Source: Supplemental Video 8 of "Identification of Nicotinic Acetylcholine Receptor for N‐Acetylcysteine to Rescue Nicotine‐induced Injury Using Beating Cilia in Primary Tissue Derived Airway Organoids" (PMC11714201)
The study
The authors grow airway organoids from human bronchial tissue removed at surgery. The organoids are apical-out, with cilia on the outer surface. They are exposed to cigarette smoke, cigarette condensate or nicotine, with or without NAC, and ciliary beating is measured.

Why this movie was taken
It tests NAC during exposure to cigarette condensate (a filtered extract of tobacco leaves in medium; its concentration is not given for this movie). Bright-field, no fluorescent marker. Twelve panels: rows are NAC at 5 mM (top), 0.05 mM (middle) and 0 mM (bottom); columns are 0, 3, 6 and 9 h of treatment. All panels play together, so playback does not run from 0 to 9 h; each is a short clip. The methods give 10 s recordings with a 100X objective; playback speed is not stated. The analysis aligns images to the first one, so tilting frames and black corners are probably from alignment. Scale bar 50 µm. The labels do not mention condensate; that comes from the caption.

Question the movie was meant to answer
Does ciliary beating in condensate-exposed organoids differ with NAC concentration and treatment time, and if so how?

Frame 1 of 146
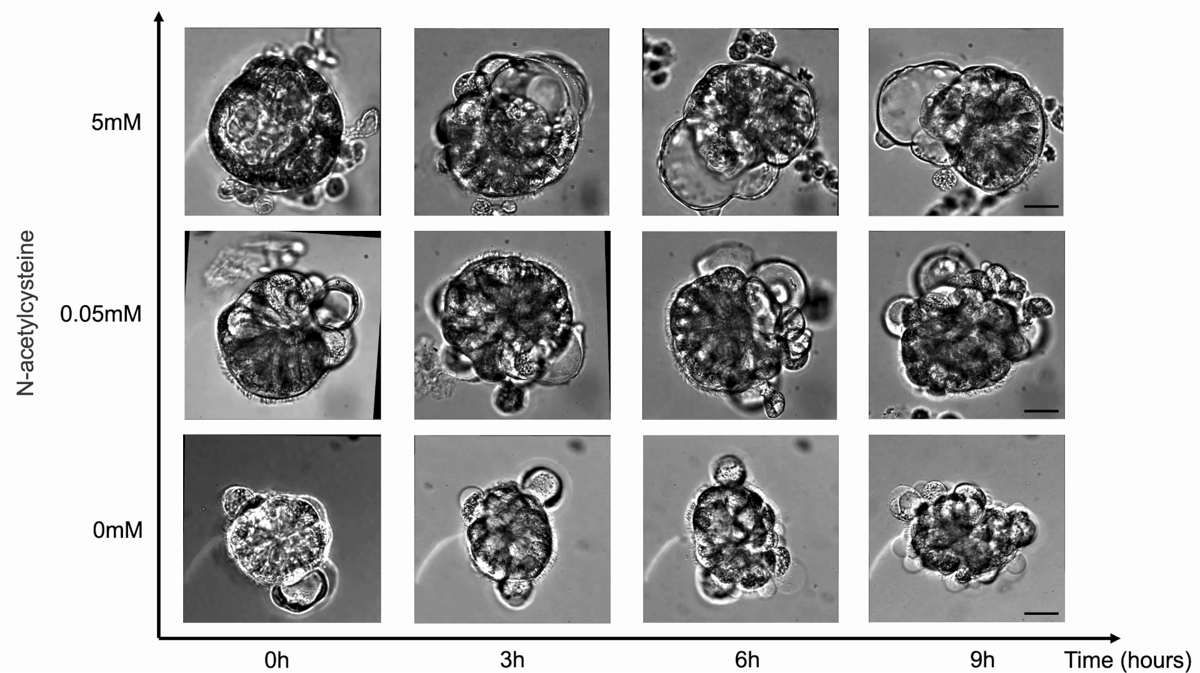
Each organoid is a ball of human bronchial epithelium turned inside out, so its multiciliated cells face the medium instead of a lumen. Tall cells converge on the centre, clearest in the 0.05 mM NAC organoid at 0 h, and their apical faces carry a fine fringe of cilia. The fringe is not confined to early treatment: it stands on the 0.05 mM organoids at 3, 6 and 9 h, on the organoids without NAC at 3 and 6 h, and on part of the 5 mM organoid at 9 h. In each cilium, ATP-driven dynein motors slide microtubule doublets to produce the bending stroke, so beating depends on cell energy supply and an intact axoneme. Condensate probably threatens beating through nicotine, oxidants and reactive aldehydes. NAC can react with some of these directly and supplies cysteine for glutathione; the experiment asks whether that keeps cilia beating.

The epithelia are still cohesive, but many bear clear, swollen vesicles or rounded cells. Without NAC, the 9 h organoid is lobed and ringed by pale blebs, which suggests membrane injury or cell shedding. Large clear swellings also occur at 5 mM, and rounded bodies are present at 0 h, so these features alone do not indicate condensate toxicity. The organoids without NAC are already smaller at 0 h, so size is not a treatment effect. A fringe shows that cilia are present; cilia can be present and immotile, as in airway organoids from some patients with primary ciliary dyskinesia (PMC8647008), so beating must be judged from motion.

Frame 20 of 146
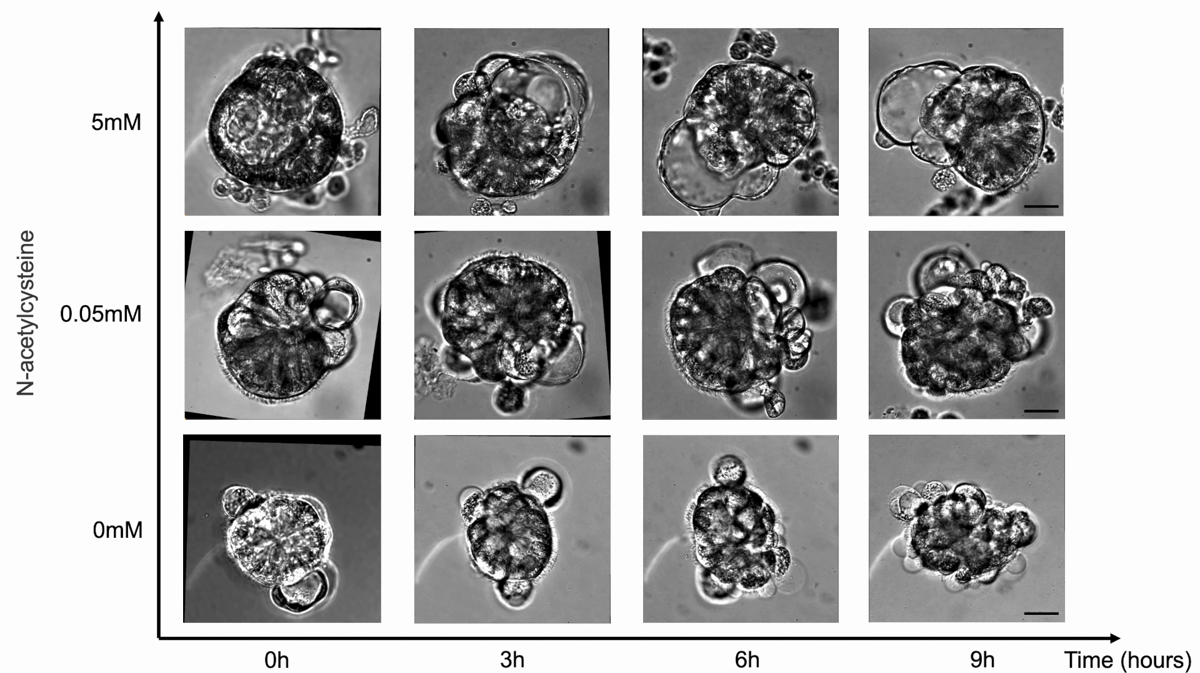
Cilia beat on some of these epithelia and stand still on others. At 0.05 mM NAC the fringe changes from image to image along the free surfaces at 0 and 3 h, and more weakly along one flank at 6 h, while at 9 h it is visible but motionless. Without NAC, beating is strong at 0 h, limited to small patches at 3 h and undetectable at 6 and 9 h. At 5 mM the rim and the rounded cells on it move at every treatment time, including 9 h. The likely cause is that condensate stops the dynein-driven stroke with time and NAC delays this, though each panel is one organoid.

The same beating probably moves whole organoids. If the tilting of the recorded frame comes from alignment, the 0.05 mM organoid at 0 h turns about five degrees, its 3 h counterpart about four the other way, and the 0 h organoid without NAC turns about two while being displaced by several per cent of its diameter. In the authors' companion recordings, apical-out organoids with beating cilia drift, spin or stay in place, so stillness of the whole ball is not ciliary arrest; stillness of the cilia is.

Beat frequency cannot be read at this sampling. The swellings and blebs keep their form, as expected for seconds-long clips.

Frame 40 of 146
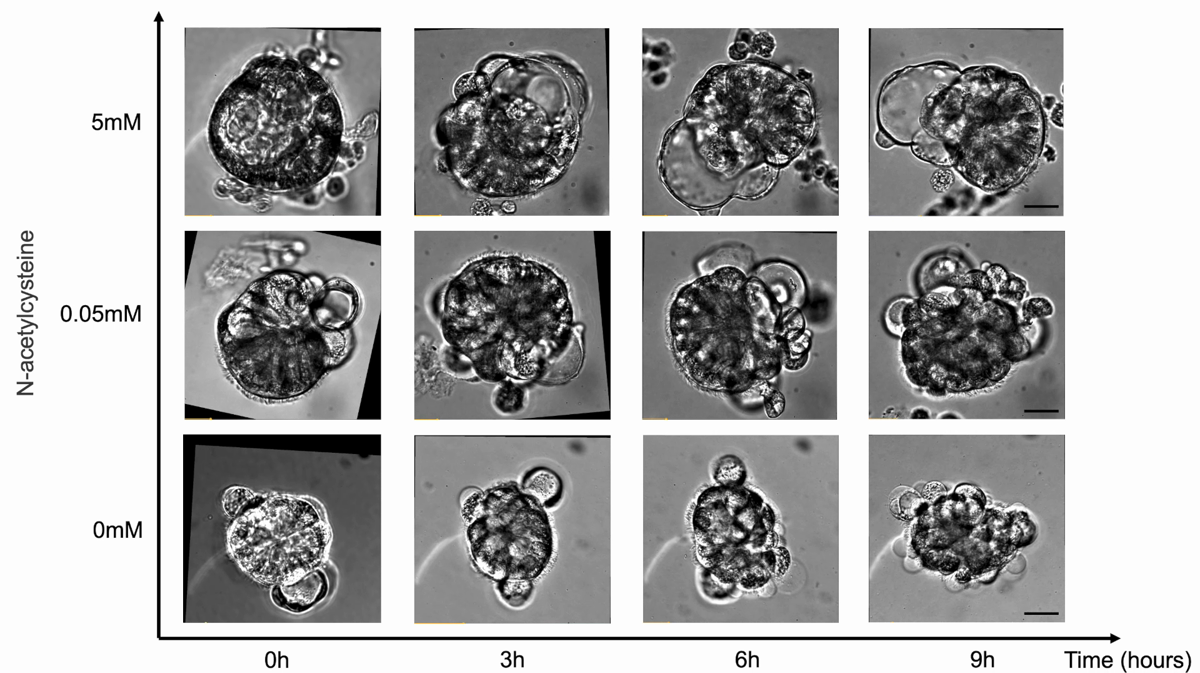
The epithelium in 5 mM NAC is still driving motion at its surface at 9 h. Its lower rim carries cilia that keep changing shape, a loose granular cell beside it turns in place, and the clumped cells at its edge jostle while the epithelium itself keeps its form. The organoid also rocks a little against the fixed background. Beating cilia stirring the fluid and brushing attached cells would do all of this. At the same treatment time the organoids in 0.05 mM NAC and without NAC show no ciliary motion, so a general vibration or current in the dish is a poor explanation, though each panel is a separate clip.

The 0.05 mM organoid at 0 h turns about four degrees further, to roughly twelve. The 0 h organoid without NAC turns one or two degrees the same way and is carried about as far as before. The 0.05 mM organoid at 3 h hardly turns, while a slight tilt appears at 5 mM at 0 and 3 h. Opposite senses of rotation are expected if each epithelium sets its own net torque through its cilia arrangement.

The granular material beside the 0.05 mM, 0 h organoid stays with the turning epithelium but quivers constantly. It is probably held by mucus or cell contacts and shaken by the cilia next to it.

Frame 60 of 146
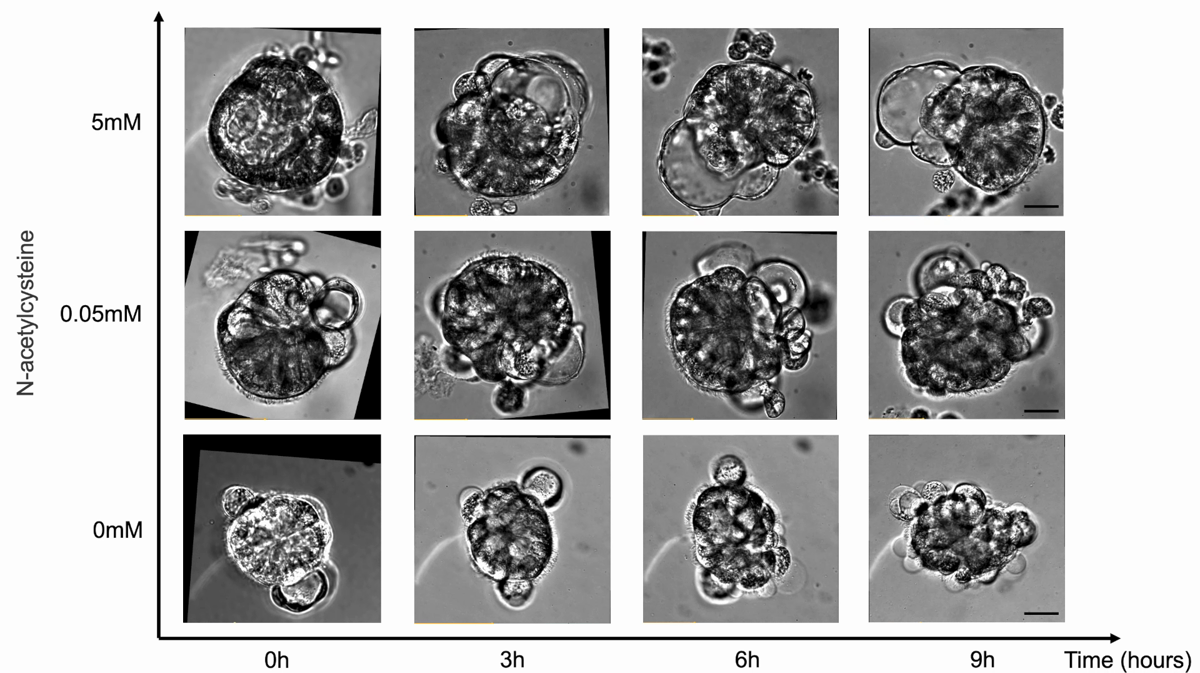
Beating at 6 h depends on which epithelium is watched. In 0.05 mM NAC, cilia along one flank and a few neighbouring stretches still move, weakly compared with the same dose at 0 and 3 h, while the fringe between them stands still. Without NAC, the 6 h cilia remain upright and individually visible but do not move, although tiny specks in the surrounding medium jiggle. The clip is therefore live, and the arrest belongs to the cilia. Cilia that keep their length and stance but stop suggest a failure of the motor or its ATP supply, or of the signals that permit beating, before any loss of the structure. At 5 mM, the 6 h rim and the rounded cells on it keep moving.

The organoids at 0.05 mM NAC (0 and 3 h) and without NAC (0 h) keep turning slowly in their own directions, by about two degrees or less, and the one without NAC also drifts on at an unchanged pace. None reverses, so a steady torque and push fit better than random jostling. The 5 mM organoid at 0 h turns by a similar amount.

The swellings move with each epithelium as one body, so cell contacts still hold its lobes.

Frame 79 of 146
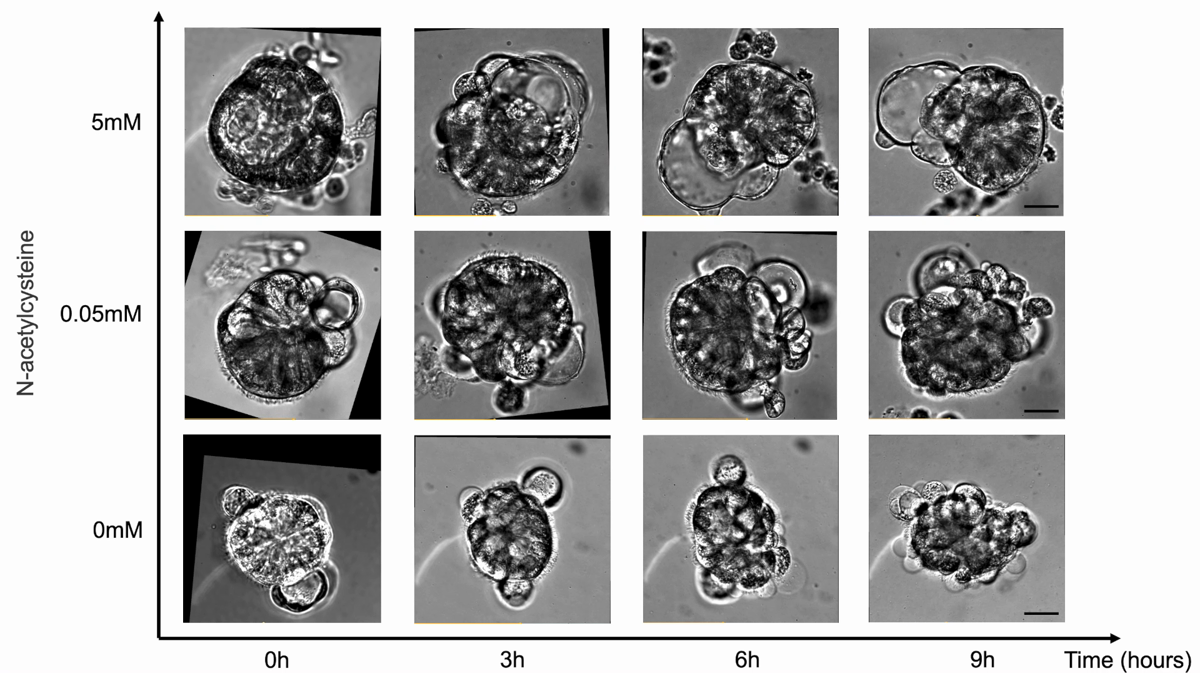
Without NAC, only a few groups of cells are still beating at 3 h. Movement is confined to short patches on one flank and near the lower pole, while cilia beside them are plainly present and still. Condensate therefore seems to stop cells, or neighbouring groups of cells, one after another rather than slowing the whole surface evenly; they may differ in dose received, glutathione reserve or energy supply. With 0.05 mM NAC at 3 h, the cilia beat in a continuous band along much of the free surface.

The 0.05 mM organoid at 0 h turns another two or three degrees. At this scale viscosity overwhelms inertia, so an organoid would stop almost at once if the driving force ceased. Its cilia are visibly beating, so ciliary thrust is the likeliest drive, though a current could add to it. The 3 h organoid at 0.05 mM turns only about a degree despite its active fringe, as expected when thrusts on different faces cancel or the ball is tethered. The 0 h organoid without NAC turns about a degree and continues its steady drift.

The 0.05 mM fringe at 9 h is still in place and motionless, so that epithelium has kept its cilia but lost their beat.

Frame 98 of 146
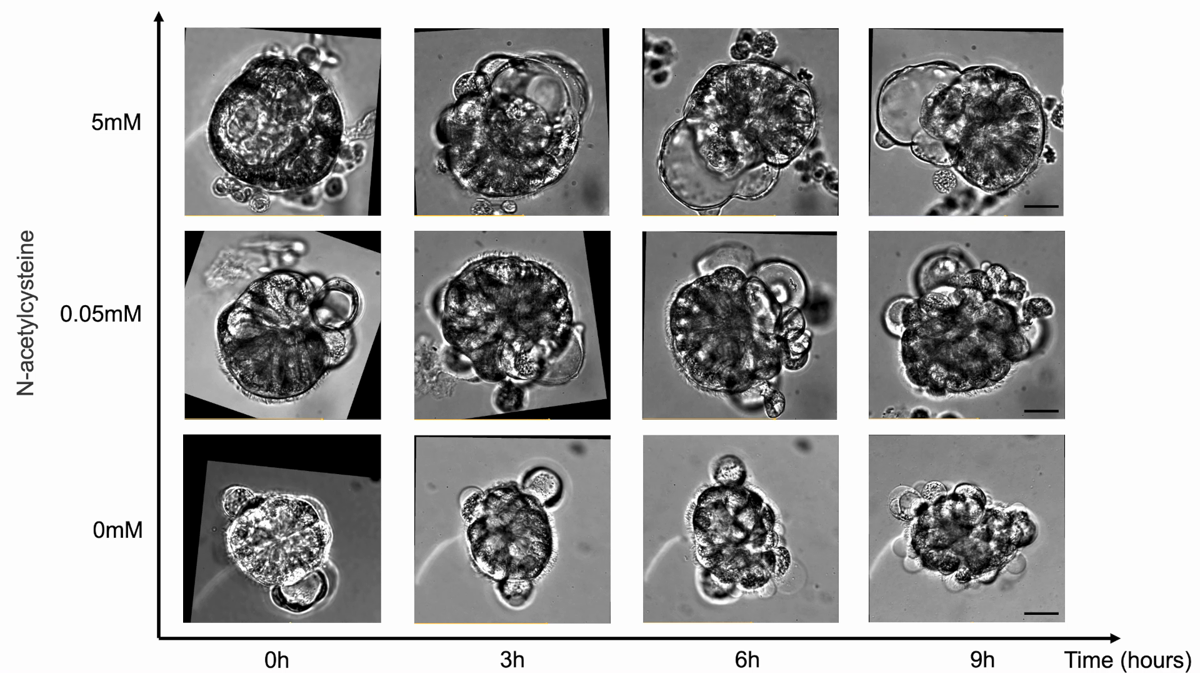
The 0.05 mM NAC epithelium at 0 h is still the main rotator, adding about two degrees, while its 3 h counterpart adds one or slightly more in the opposite direction. Both carry a continuously beating stretch of cilia, so similar ciliary activity can give different turning; the ball's rotation reports the imbalance of thrust, not its strength. Turning of the 3 h organoid has been uneven, which could come from faces drifting in and out of balance or from its granular material acting as a flexible tether.

The 0 h organoid without NAC is again carried along at its earlier pace. At 5 mM, the 0 h organoid turns about a degree further while the rounded cells beneath it shake to and fro beside the rim, returning close to where they were. They are loosely attached and stirred rather than swept away.

The 9 h organoid at 5 mM shifts by a few per cent of its diameter and tilts slightly, while its ciliary rim and the cells touching it keep moving. The 9 h organoids in 0.05 mM NAC and without NAC show neither displacement nor ciliary motion. The combination of a moving rim and a moving ball at 5 mM supports retained beating at that dose.

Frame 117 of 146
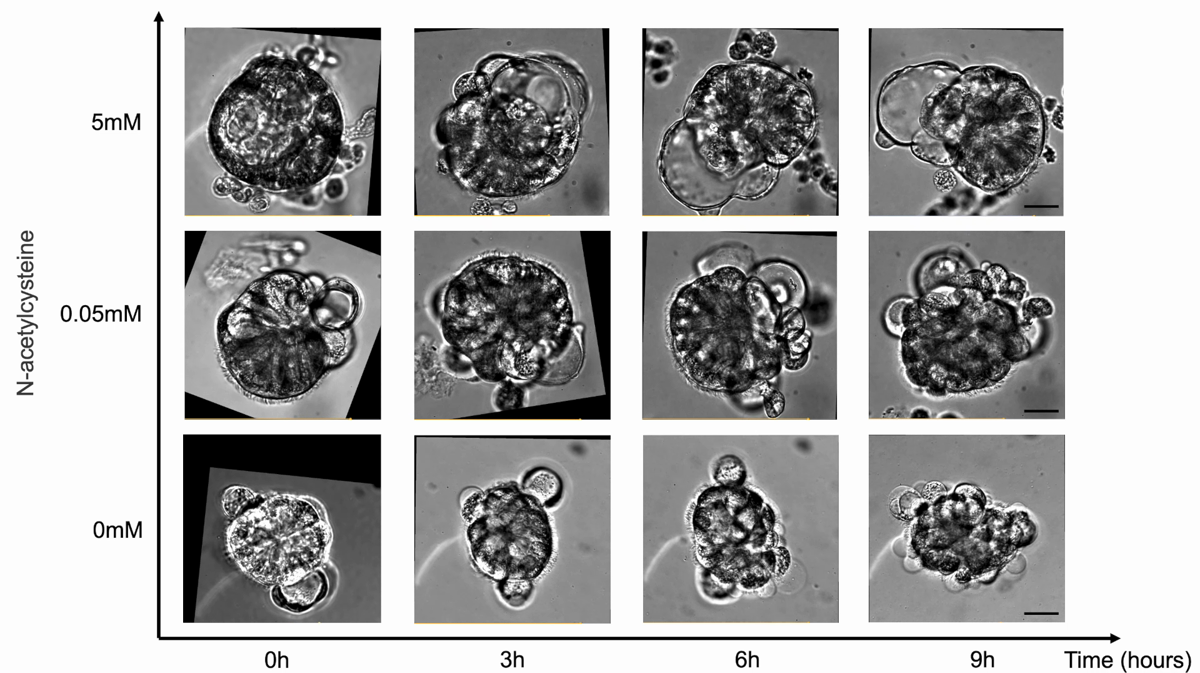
The epithelium without NAC at 0 h is being carried along steadily, as it has been throughout: this interval adds about a sixteenth of its diameter, close to every earlier interval, with no clear change in tilt. In viscous medium this takes a sustained push. Its cilia are beating around much of the visible rim, so unequal thrust on opposite faces could supply it, although a current carrying a free-floating organoid would look the same.

The 0.05 mM organoids at 0 and 3 h turn a further one degree or so in their original directions. Their fringes move as strongly as before, so the slower turning of the 0 h organoid is not a weakening beat; nearly cancelling thrusts or tethering explain it better.

The later-treatment epithelia differ by dose. At 5 mM, the 6 and 9 h organoids rock slightly and the cells on their rims keep moving. At 0.05 mM, part of the 6 h fringe still beats and the 9 h fringe is still. Without NAC, neither the 6 h nor the 9 h organoid moves or shows beating. Blebs and swellings stay the same, so the difference lies in motility and not in any change of form during the clip.

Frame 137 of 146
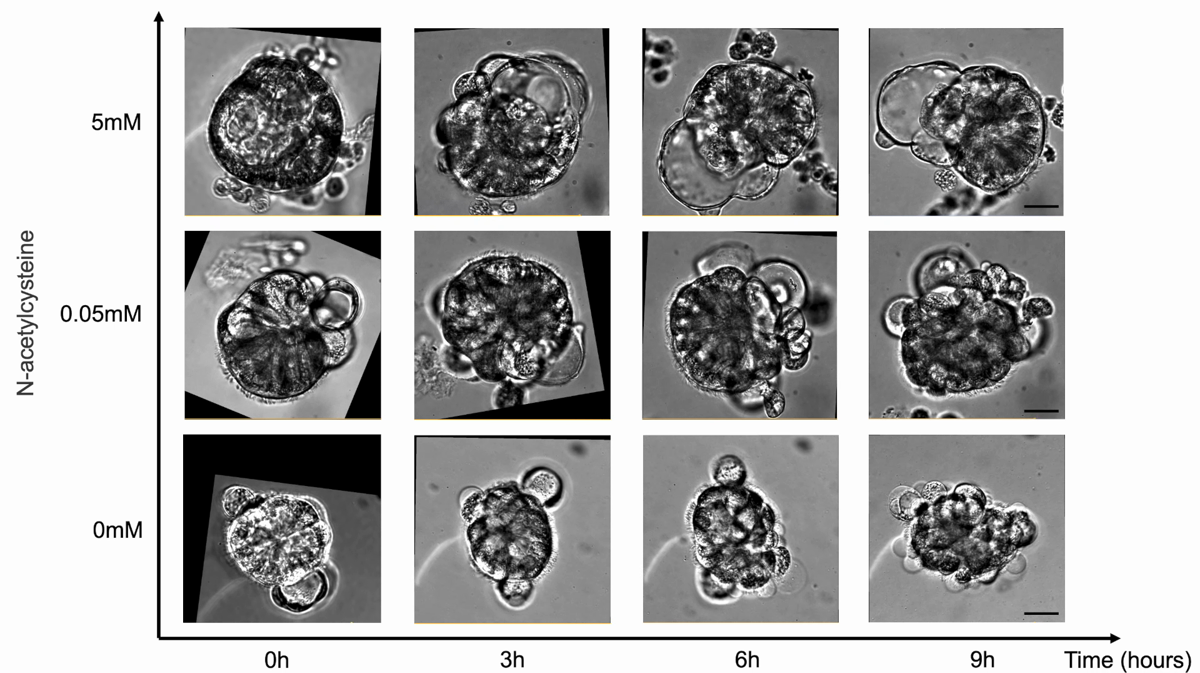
Propulsion without NAC at 0 h still works mainly as a push: the organoid is displaced by roughly another 12 µm by the printed scale bar, slightly more than in the previous interval, and turns one or two degrees. The direction has not changed, which fits a sustained imbalance of thrust from its beating rim, though a steady current could give the same path.

The 0.05 mM organoid at 0 h turns about two degrees further and the 3 h organoid about one or less. Both keep beating cilia and radial cell packing, and their granular material stays alongside while quivering. At 5 mM, 0 h, the loose cells under the epithelium go on shaking in place.

Whole-organoid propulsion at 0 h occurs with and without NAC, so by itself it shows no NAC benefit. The cilia do show a difference: at 9 h they beat at 5 mM but are motionless at 0.05 mM and without NAC, and at 6 h they beat at 5 mM, partly at 0.05 mM and not at all without NAC. This is the pattern expected if more thiol reserve lets ciliated cells withstand condensate longer, although the frames do not report glutathione or oxidants.

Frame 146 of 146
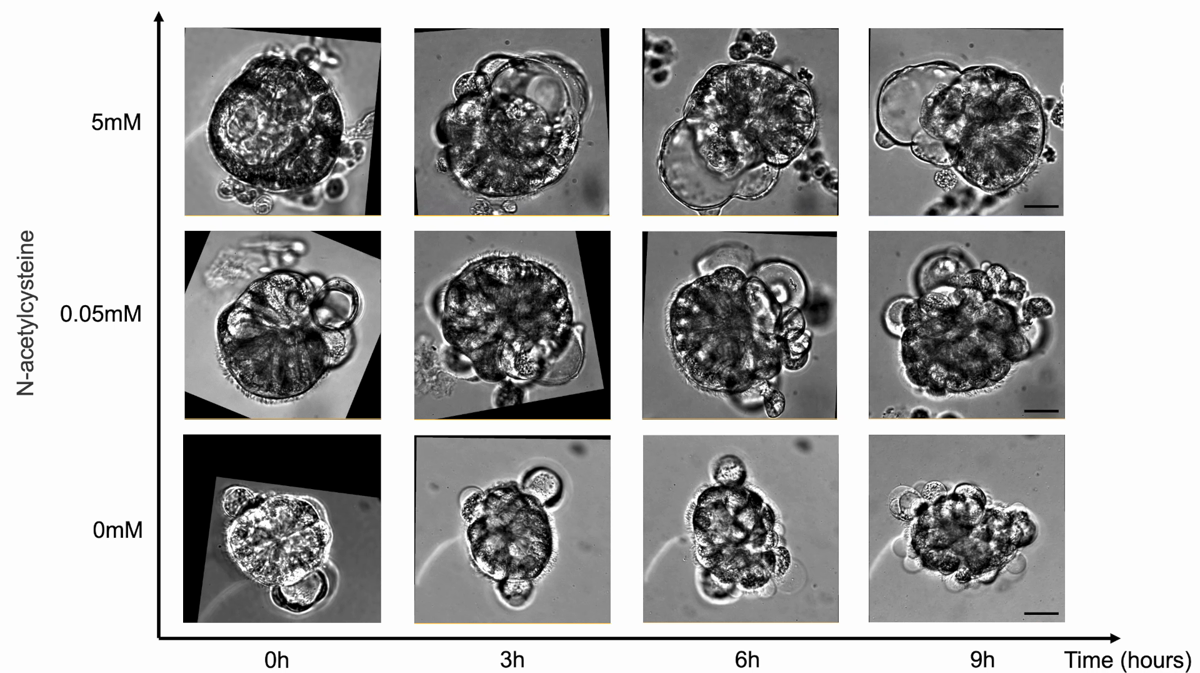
The ciliary pattern holds to the end of the clips. In 5 mM NAC, cilia and the cells they shake move at 0, 3, 6 and 9 h. In 0.05 mM NAC, they beat over long stretches at 0 and 3 h, weakly in part at 6 h, and not at 9 h. Without NAC, they beat strongly at 0 h, only in small patches at 3 h, and not at 6 or 9 h. The motionless fringes still stand upright, so the cells have lost beating and not their cilia.

Whole-organoid motion adds little over this shorter interval. The 0 h organoid without NAC moves on at nearly its usual pace, so its small displacement reflects the shorter time. The 0.05 mM organoids at 0 and 3 h show no turning beyond the jitter between images, yet their fringes are as active as before. Beating and travel are thus separable: an organoid can beat without going anywhere.

The frames support a dose-related delay of ciliary arrest by NAC in condensate. They do not give beat frequency, and one organoid per condition leaves donor and organoid differences open; recordings at full speed, compared with each organoid's own 0 h value, would settle the size of the effect.

